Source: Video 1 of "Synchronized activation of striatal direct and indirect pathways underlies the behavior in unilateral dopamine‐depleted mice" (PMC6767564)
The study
The authors destroy dopamine neurons on one side of the mouse brain with 6-hydroxydopamine, then image calcium in striatal slices from D1-eGFP or D2-eGFP mice. Other experiments use channelrhodopsin in slices and behaving animals.

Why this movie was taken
It is an example of recording without stimulation in a slice from a dopamine-depleted animal. Cells are loaded with a calcium dye (Fluo-4 in these experiments); the supplement says calcium activity is seen as white spots. Single greyscale panel, camera on an upright microscope, 10x objective. Such recordings last 180 s at 250-500 ms per frame, with a field of about 800 x 600 µm; no clock or scale bar is visible in the frames seen, and playback speed is unknown. Which eGFP line was used is not stated.

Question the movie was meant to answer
What calcium activity occurs in the slice, where, and how is it distributed among cells and over time?

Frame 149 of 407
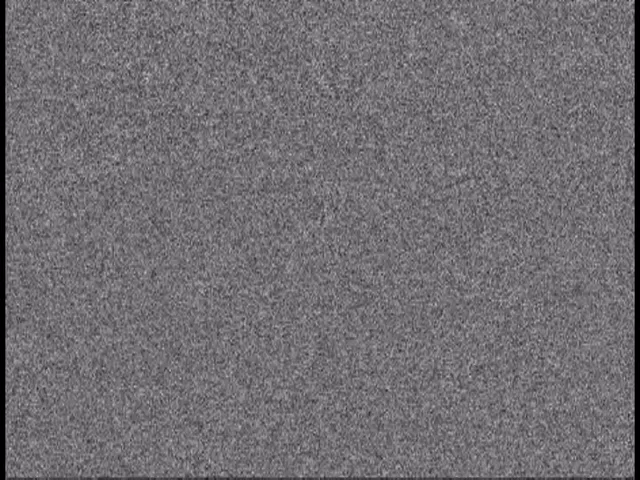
The slice holds striatal tissue, in which about 95% of neurons in rodents are GABAergic spiny projection neurons, split between D1-receptor cells of the direct pathway and D2-receptor cells of the indirect pathway, alongside sparse interneurons and glia. Projection neurons normally rest near -80 mV, held there by inward-rectifier potassium channels, and fire only when convergent cortical and thalamic glutamate input lifts them. Dopamine tunes that responsiveness, raising it through D1 and lowering it through D2 receptors. Here 6-hydroxydopamine has removed that input, and the recording asks which cells become active without stimulation, and whether together or independently. When a neuron fires, voltage-gated channels admit calcium, Fluo-4 brightens, and the soma should appear as a white spot for perhaps a second or more; single spikes may go undetected.

At this moment no cell shows a calcium rise that stands out: the tissue gives only an even grain, with no soma-sized spot and no coordinated group. Resting, dye-loaded somata are not visible either, so the images probably display change in fluorescence from a reference rather than absolute dye level. This is the first image of the recording, so it probably lies close to that reference. Cells could already hold raised calcium and still look blank, and the frame therefore says nothing about whether the population is silent.

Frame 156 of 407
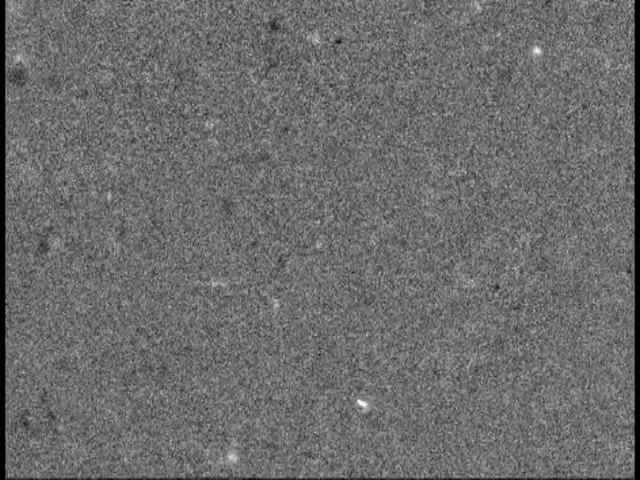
A small, scattered set of cells raises its calcium, each on its own schedule, with no wave or synchronous burst. The brightest, a slightly elongated soma-sized spot in the lower part of the field, is already strong when it first stands out and holds its brightness. A cell near the opposite upper edge climbs over several frames, another near the lower border rises later, and one at the far side peaks early and fades. Fast onset with persistence would fit spike-driven calcium entry outlasting the firing, as Fluo-4 follows slow calcium clearance, although release from internal stores could also hold calcium up. Slow risers could be neurons firing repeatedly or glia; the dye does not distinguish them.

Dark spots also deepen within the first few frames, probably cells whose calcium was already raised when the reference was taken and is now falling. Slight tissue movement could instead add bright-dark pairs, but most of these sites have no bright partner.

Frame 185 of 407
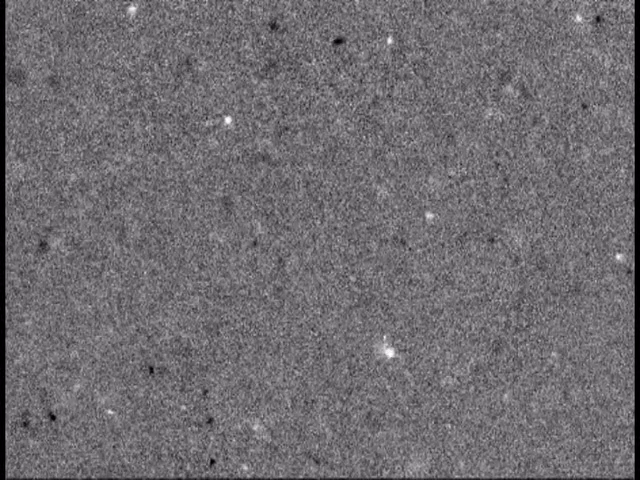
Activity passes from one scattered set of cells to another, with little overlap and no spreading front. The elongated cell that led earlier loses its signal soon after a central cell and two upper cells switch on. One of those upper cells fades quickly, while the central cell and the other stay bright for about ten frames, then dim. A broad patch on the far left flares and fades in between. Now a lower-central soma brightens abruptly with a diffuse surround, perhaps dye in its proximal dendrites or out-of-focus light. One upper-edge and one right-edge cell come on within a frame or two of it, but they lie far away and the cells between stay dim, so coincidence is the simplest reading.

Such plateaus are longer than a single spike would normally give. Each could reflect a burst or sustained depolarization followed by calcium extrusion and uptake into stores. In other striatal slices, however, neurons and astrocytes also make slow, repeating calcium rises lasting many seconds that persist without action potentials and come from mGluR5-driven store release (PMC3893197). Fluo-4 alone does not separate these.

The dark spots stay in place and deepen, and others join them. That supports a fixed reference near the first image: these cells were probably active then and have since lost calcium. Most lack a bright partner, which argues against drift for them.

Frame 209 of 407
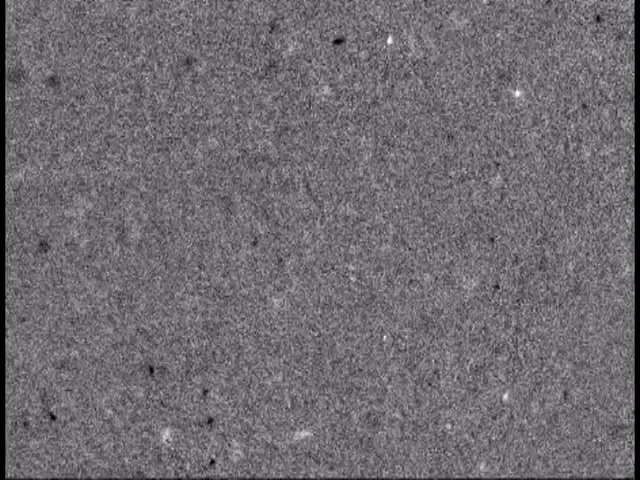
More cells overlap here than before, then the population falls back towards baseline. While the lower-central soma is still bright, several upper cells on the far side switch on within a few frames of each other, and others join, including one in the near lower corner with a tapering, process-like extension. Most have dimmed about ten frames later. Their onsets and durations differ and no front links them, so weak shared drive or chance overlap fits better than a wave. Collateral inhibition between projection neurons can limit co-activation in intact striatum, but it is reported to weaken after dopamine loss (reviewed in PMC3818482), so it may contribute little here.

The lower-central soma and its surround decay together, as expected when calcium entry stops and clearance takes over. A tiny point beside it persists, so that point is probably a separate structure. One upper spot stays bright throughout, suggesting sustained calcium elevation, perhaps in a damaged cell, and an upper-right cell has come on and is holding. Broad patches appearing late near the lower border could be glia or out-of-focus neurons. Many dark sites remain fixed and two upper ones deepen, still consistent with cells below their reference level.

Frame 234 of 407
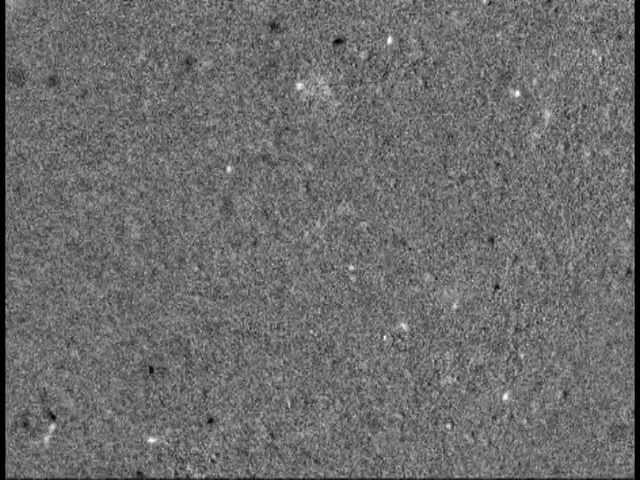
The network becomes active again after its lull, through staggered, local episodes rather than a field-wide burst. Two neighbouring central sites rise within a frame or two of each other, hold for roughly ten frames and are gone by the end, leaving only a faint oblique trace between them. One of the two is the central cell that lit early in the recording, so this looks like the same cell entering a second episode. The pair could be two cells sharing input, or one cell's soma and process; proximity alone does not show a synapse. Further cells follow: one beside the persistent tiny point, one far to the upper side that soon fades, then one near the lower border and others just switching on.

A broad upper patch instead brightens early and spreads as it dims, with no sharp soma. That could be astrocytic calcium or out-of-focus neuropil; a compact cell lights beside it only at the end.

Several dark sites move back to background while others remain, as expected if those cells' calcium is rising again towards its reference level. Two upper spots stay bright throughout; at least the right-hand one, which switched on recently, may be a long calcium plateau. The lower-right spot and the tiny point have instead been gaining brightness slowly and steadily, unlike an episode, so tissue movement or slow dye change is more likely there.

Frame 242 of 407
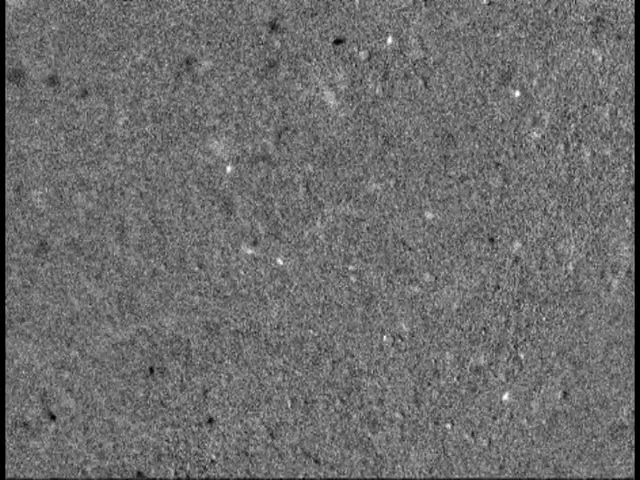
The active set turns over again: several cells lose calcium together while a few distant ones gain it. The compact cell beside the broad upper patch and the one near the lower border fade first. The near-corner cell, on its second episode, then dims along with its process, and the soma by the tiny point fades gradually, as expected once calcium entry stops and clearance dominates.

Two neighbouring cells left of centre take over. One rises first and the other follows a frame or two later, with a fainter cell right of centre appearing at about the same time. The pair may share input, but chance is not excluded.

The broad patch outlasts its compact neighbour and brightens at one end, so the two signals are not locked together; glia or neuropil remains plausible. Another diffuse patch appears beside the upper-left cell, which was already bright.

The two long-lasting upper spots still do not decay, while the lower-right spot only continues its slow, steady gain, which fits movement or slow dye change better than firing. Far-left dark sites deepen while one on the opposite side starts back towards background, probably because that cell's calcium is rising again, so cells fall below and regain their reference independently.

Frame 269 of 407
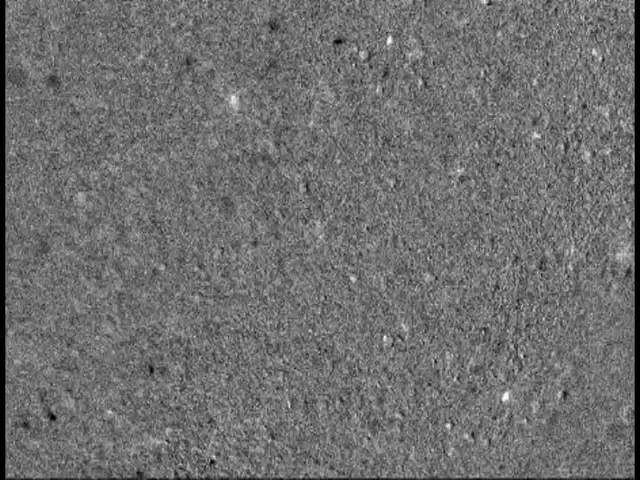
A local cluster at the far-left edge gives the strongest episode of this interval. One cell brightens, then within a few frames a second lights above it while diffuse signal appears around both. Most of this fades soon after, though the first cell lingers. Shared input to neighbouring neurons or astrocytic calcium could explain the cluster, as could chance; the haze favours some glial or neuropil contribution without proving it.

Elsewhere cells that were active before come back. The central cell enters its third episode and clears in about ten frames. The soma by the tiny point dims by about half, rises again, holds for about ten frames and fades. The dark site at the upper centre returns to background for about nine frames and then goes dark again, which is how a cell with raised calcium at the reference would look on firing once more. Such repeats argue for viable, recurrently active cells. Meanwhile the left-of-centre pair fades one cell at a time, lower-border cells flare briefly, and an upper cell left of centre is now brightening with a soft halo.

The long-lasting upper-right spot decays early here after more than fifty frames, so it was probably a long plateau rather than irreversible damage. The upper-central spot remains bright; the lower-right spot keeps its slow drift-like gain.

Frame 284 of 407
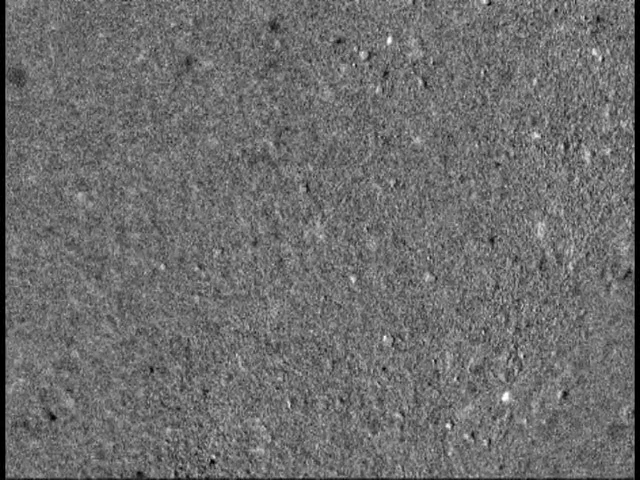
The population drops into a sparse phase, with most active cells losing calcium and few replacing them. The upper cell left of centre that had just lit with a halo is almost back to background two frames later, much faster than the ten-frame plateaus, so it probably had a short burst whose calcium was quickly cleared. A cell right of centre fades about as fast. The soma by the tiny point completes its decay, and the diffuse signal at the right edge wanes more slowly.

Later a broad, soft-edged site farther right gradually brightens and stays bright, while a fainter upper-central spot appears. The slow rise and blurred outline suit an out-of-focus neuron or an astrocyte.

A lower-left dark site jumps above background within a few frames and then sinks again, and the upper-central dark site partly recovers before darkening. These brief excursions look like renewed calcium rises in cells that were already high at the reference, so even the quiet phase has activity that the display hides. By contrast, small bright-dark pairs with similar orientation now dot the right half. That texture has grown steadily since the start, and the lower-right spot and the tiny point have grown with it, so tissue movement is their likeliest cause. The upper-central spot stays steady.

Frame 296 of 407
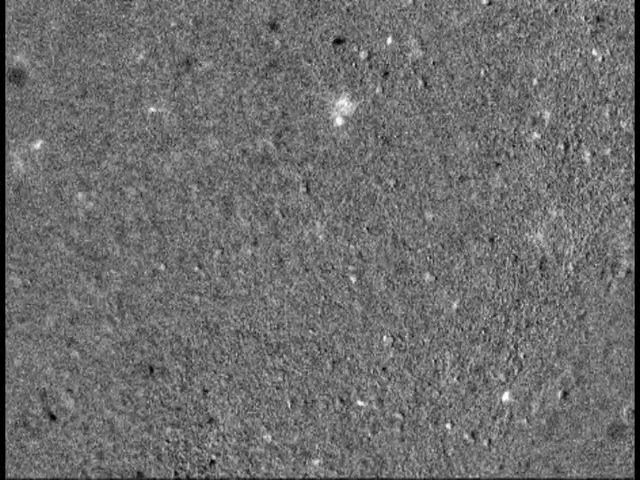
The network leaves its sparse phase through a strong local event and several cells that have been active before. At the upper-central site, a diffuse patch appears first; two frames later it is bright and irregular, and a compact spot beneath it then sharpens while the patch stays bright. The compact spot lies where an upper cell lit early in the recording without any patch, so the two can act apart. The patch is several times wider, with ragged edges and no clear soma, which suits an astrocyte with its fine processes beside a neuron; one neuron with calcium-filled dendrites remains possible. The order alone does not show that glia drove the cell.

On the far left, a dark site turns into a soft bright spot for about ten frames, as a cell that was high at the reference would if it fired again. A compact cell above another dark site flares for only a few frames, and the upper cell of the earlier left-edge cluster then takes over. Near the lower border, the elongated cell that led the opening frames and another earlier site switch on again, so the network is partly drawing on the same cells.

The broad right-hand site gains a second focus alongside, then dims as it spreads, favouring glia or neuropil over a single out-of-focus soma. One upper dark site deepens early and stays dark.

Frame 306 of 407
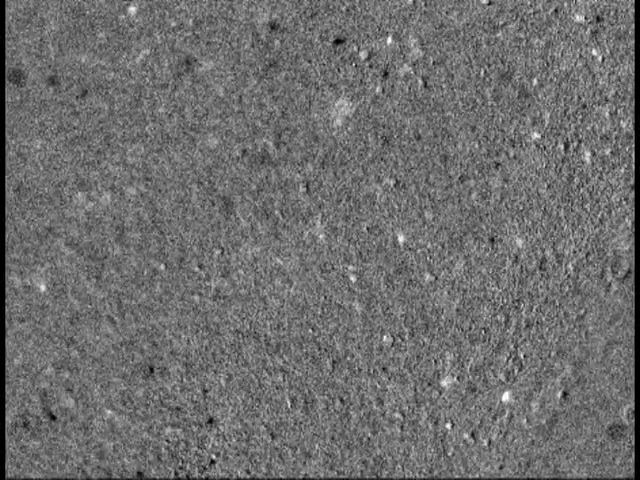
Activity passes to a new scattered set of cells while the upper-central event winds down. Its compact spot and ragged patch hold for about the first seven frames, then lose calcium together, leaving both faint at the end. This parallel decay suits one neuron with calcium-filled dendrites or two coupled cells, but the compact site has also been active alone, so a neuron beside an astrocyte is not excluded.

A cell right of centre switches on within a frame or two, tapers upward like a soma with a proximal dendrite, and dims only slightly by the end. Its abrupt rise and plateau suit sustained calcium entry, as in a spike burst, or store release. Cells near the upper-left edge, lower right and farther right follow at different times, the first two at sites that were active earlier, and a far-left cell lights last, after the one above it has faded. The distances and staggered onsets argue against a spreading wave.

Two neighbouring upper-left sites darken at nearly the same time, so those cells probably fell below their reference calcium together.

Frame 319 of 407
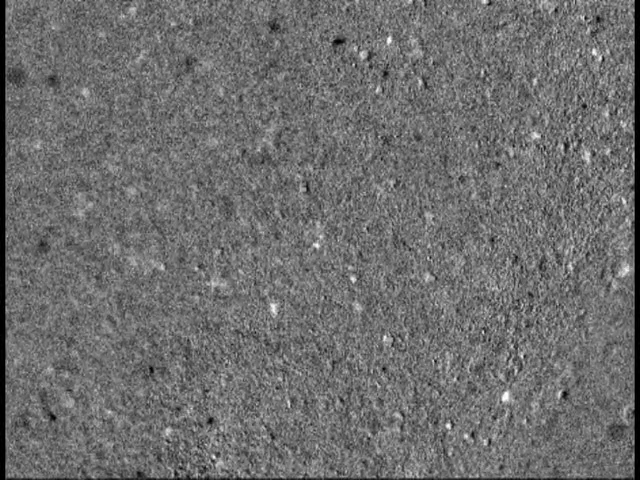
The active set turns over almost completely, again without a spreading front. Three separated cells switch on within about two frames: a star-shaped central cell, an elongated cell below and left of it, and a smaller one lower still that fades almost at once. With an onset somewhere in the field roughly every one or two frames, three together is expected by chance, so it needs no common drive. Their very different durations show that each cell sustains or clears calcium on its own terms.

The star-shaped cell holds for several frames, then its soma and short radiating processes fade together. That suits a burst filling the soma and proximal dendrites with calcium, though an astrocyte has a similar shape. The elongated cell outlasts it, dimming only late. A cell farther right rises abruptly and is almost gone four frames later.

At the end the central cell begins its fourth episode and a right-edge site its third, each at the place where it lit before. The earlier right-of-centre cell meanwhile drops to half within a few frames after its plateau, so calcium clearance is quick once entry stops.

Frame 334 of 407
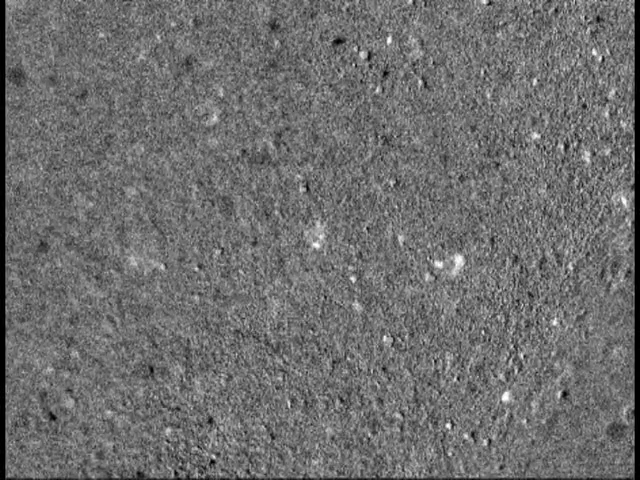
The network dips, then restarts largely at sites that have just been active. The central spot loses its calcium within about five frames, then flares again a few frames later inside a granular patch that glows faintly first. This cell has now been active repeatedly through the recording, which suggests recurrent bursts or store-driven oscillation in a viable cell, with the patch being its dendrites or an adjacent astrocyte.

Right of centre, a faint haze precedes an abrupt rise in a cell with a short tail, at the same place as the cell that flared briefly about fifteen frames earlier. This time it stays bright, so one cell can make both a short and a long episode. About five frames later a compact neighbour lights beside it. Shared input or local coupling could explain the delay, but so could chance or a process of the same cell filling with calcium. The elongated cell has meanwhile cleared.

At the right edge, one site fades to or below reference while another above it brightens gradually and gains a halo, a slow course that fits glia or repeated firing. An upper-left cell is only now switching on.

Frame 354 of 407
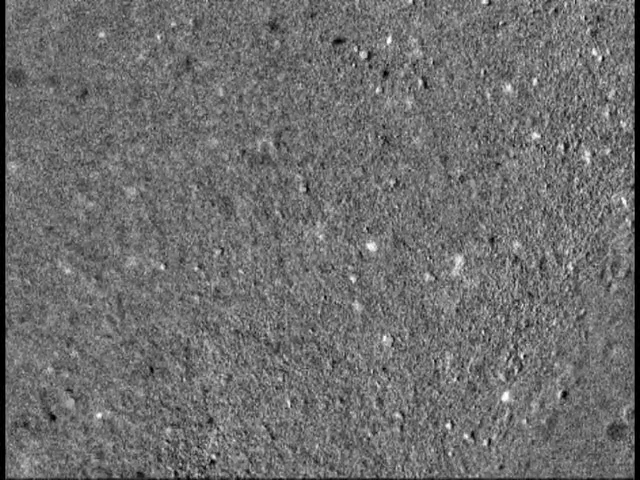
The active set turns over again, and the double event right of centre comes apart. The compact neighbour loses its calcium within about seven frames, while the larger cell with the tail stays bright and then dims slowly. Independent decay favours two cells, or two compartments clearing calcium separately, over one uniformly filled cell. In the central granular patch the flaring spot fades first; the patch extends briefly away from it, then wanes to a faint remnant. That fits dendrites or astrocytic processes outlasting a soma burst, without deciding between them.

Other cells follow at scattered sites, several of them for a second or third time. Two below the centre brighten and clear in turn, the second being the elongated cell that led the opening frames. The star-shaped cell above the centre lights again, more briefly than before. As it fades, a compact cell below it rises and holds, joined by two upper cells, one brief and one still bright; the lasting one was active early in the recording. A lower-left cell comes on last. No front links these onsets.

A far-left dark site moves back to background, as expected if that cell's calcium is rising again towards its reference.

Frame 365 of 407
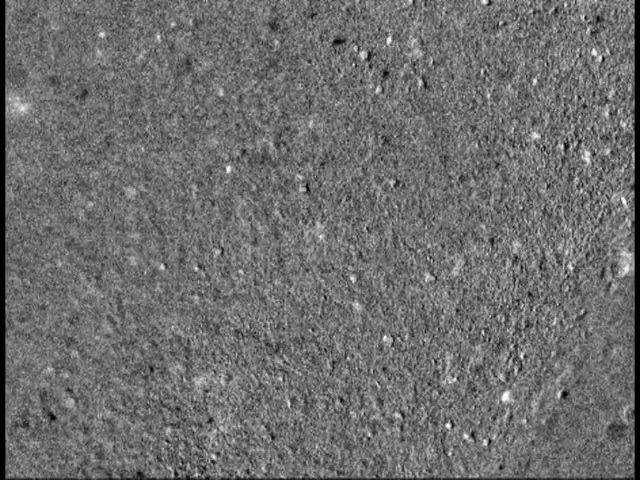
The active set turns over again, shifting from compact cells in the middle to sites nearer the edges. The lower-left cell clears within about five frames, the compact central cell and the remaining upper cell take about ten, and the tailed cell declines gradually to a faint remnant. Calcium clearance, or the tail-off of firing, therefore differs between cells.

A small upper-left cell rises over about three frames and then holds, which suits repeated spiking or store release sustaining its calcium. It lies where an upper-left cell held a similarly long plateau earlier, so this cell appears to favour long episodes. Below and left of the centre, a broad haze appears first, small foci sharpen at its margin about three frames later, and both wane. That sequence fits astrocytic or neuropil calcium, perhaps with nearby somata joining, but does not show that one drove the other.

At the end, a far-left site gains a bright core and halo within about two frames while a right-edge site brightens for the fourth time. They are separated by nearly the whole field with no front between them, so independent activation is the simplest reading.

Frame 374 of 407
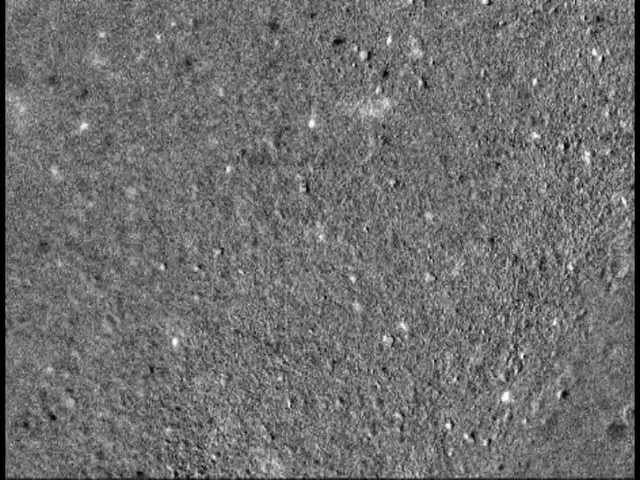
Activity recruits another scattered set of cells while the last edge sites lose calcium, and compact and diffuse signals again behave differently. The upper-central cell climbs over about three to five frames and then holds, which suits repeated spiking; it lies where a cell lit early in the recording. A ragged patch to its right emerges a few frames later and is still growing. If the field is about 800 µm wide, the patch spans some tens of micrometres, roughly one astrocyte's territory, though dendrites or neuropil remain possible.

Single cells at the lower left, upper left and below the centre switch on at different times, far apart. The one below the centre is the soma by the tiny point, active again after a long gap, and the lower-left one has also lit before. The right-edge site loses about half its signal over nine or ten frames; the far-left core fades and leaves its halo, as if soma and surrounding processes clear calcium separately.

Below and left of the centre, haze wanes in one place and appears progressively closer to the lower border. This may be slow local spread through astrocytes, or separate neighbouring episodes, so the absence of a front applies better to compact cells than to diffuse signals.

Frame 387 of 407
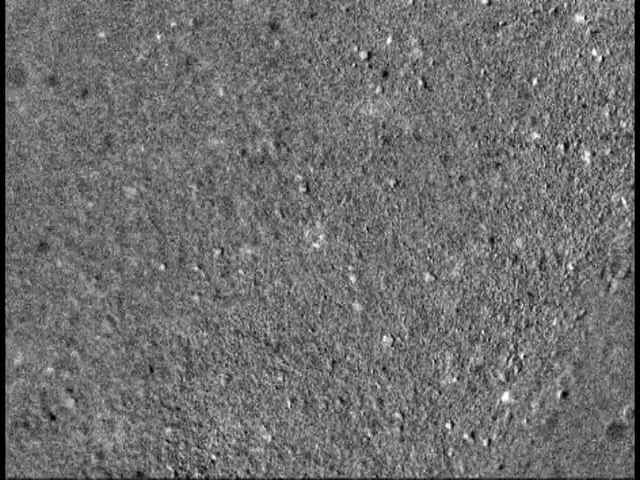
The slice moves into another sparse phase as compact cells clear their calcium and mainly diffuse episodes outlast them. The upper-central cell is dim two frames later and gone after about four. The upper-left cells fade on a similar timescale, while the lower-left cell stays bright a little longer, then drops over a few frames and leaves only haze. Firing or store release probably stopped at different moments in each, letting extrusion and store uptake take over.

The ragged patch beside the upper-central cell peaks just as that cell begins to fall, then wanes over roughly ten frames, with a compact focus at its far end that lights abruptly and fades on its own course. Because the patch and focus outlast the cell, they are unlikely to be just its dendrites. The central cell flares within two frames for a fifth time, inside its granular patch of small foci around a dimmer middle, and decays late. Astrocytic processes fit both patches, though the abrupt onset leaves neuronal dendrites possible.

An upper dark site returns to background late, probably because that cell's calcium is rising again towards its reference level. Far from the patches, one upper-right cell switches on at the end.

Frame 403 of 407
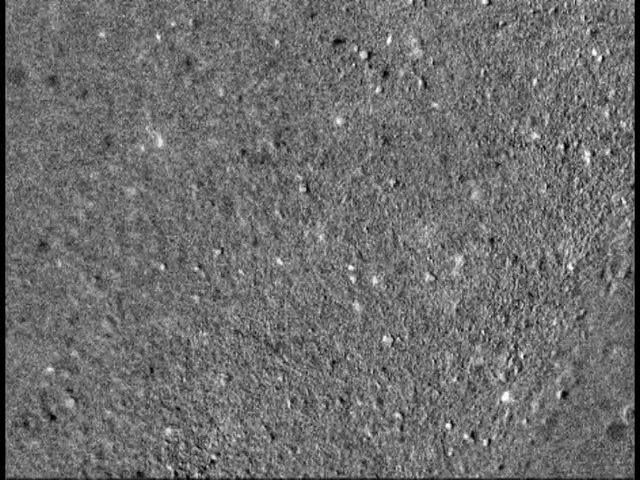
The slice leaves its sparse phase through staggered, separate calcium episodes. Just right of the centre a soma switches on within about two frames, gains a soft halo, peaks for a few frames, then shrinks to a small spot. It lies some tens of micrometres from the soma by the tiny point and showed no comparable episode before, so this is a different cell joining late, with the halo coming from proximal dendrites or out-of-focus light. The upper-right cell holds, then clears over about ten frames, while small cells above and left of the centre come on midway and hold; the left one belongs to the earlier left-of-centre pair.

Right of centre, a ragged haze emerges before one bright focus stands out within it, at the place of the tailed cell, and another faint patch appears above. Astrocytes or neuropil fit the slower haze, and the focus looks like that cell active again. The older granular patch gradually fades. Late, an upper-central cell and a hazy, elongated upper-left site light far apart, with no front between them.

One upper site darkens midway and stays dark as a neighbouring dark site returns to background, so cells still leave and regain their reference calcium separately.

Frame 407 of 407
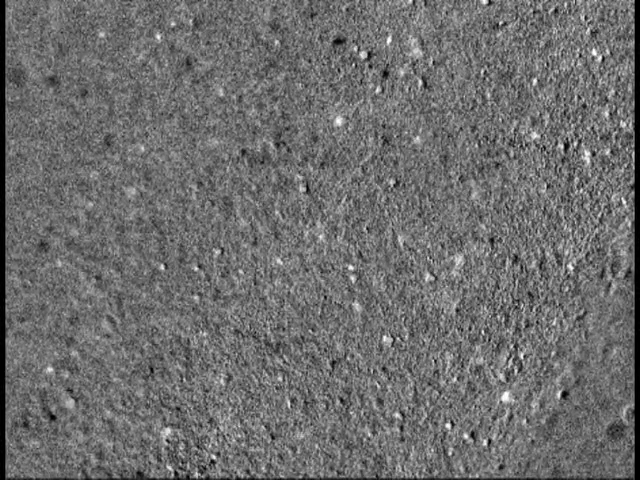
Separate cells keep trading activity to the end of the recording, and several are cells seen before. The upper-central cell is still gaining calcium: it brightens and broadens within a frame or two, then holds, as expected if spiking or store release continues. It lies where the compact cell of the strong upper-central event was, now active without the patch, which supports two separate structures there. The hazy upper-left site, which lit at nearly the same time, is almost gone two frames later, so their shared onset did not lead to a shared course. The soma just right of the centre loses most of its remaining signal over three or four frames, and a small cell to the right of the upper-central cell also clears. Just below that cell, a soft spot emerges and strengthens at the end, at a site active twice before; handover between them is possible, but chance is as likely.

The ragged haze right of centre wanes gradually while the focus within it stays bright. The lower-right spot never behaved like an episode, rising steadily and then staying at the display's limit, so it is probably a structure displaced by tissue movement.

Overall, the slice shows sparse, asynchronous calcium episodes, many repeated in what look like the same cells. Without a control slice, the movie cannot show what dopamine loss contributes.

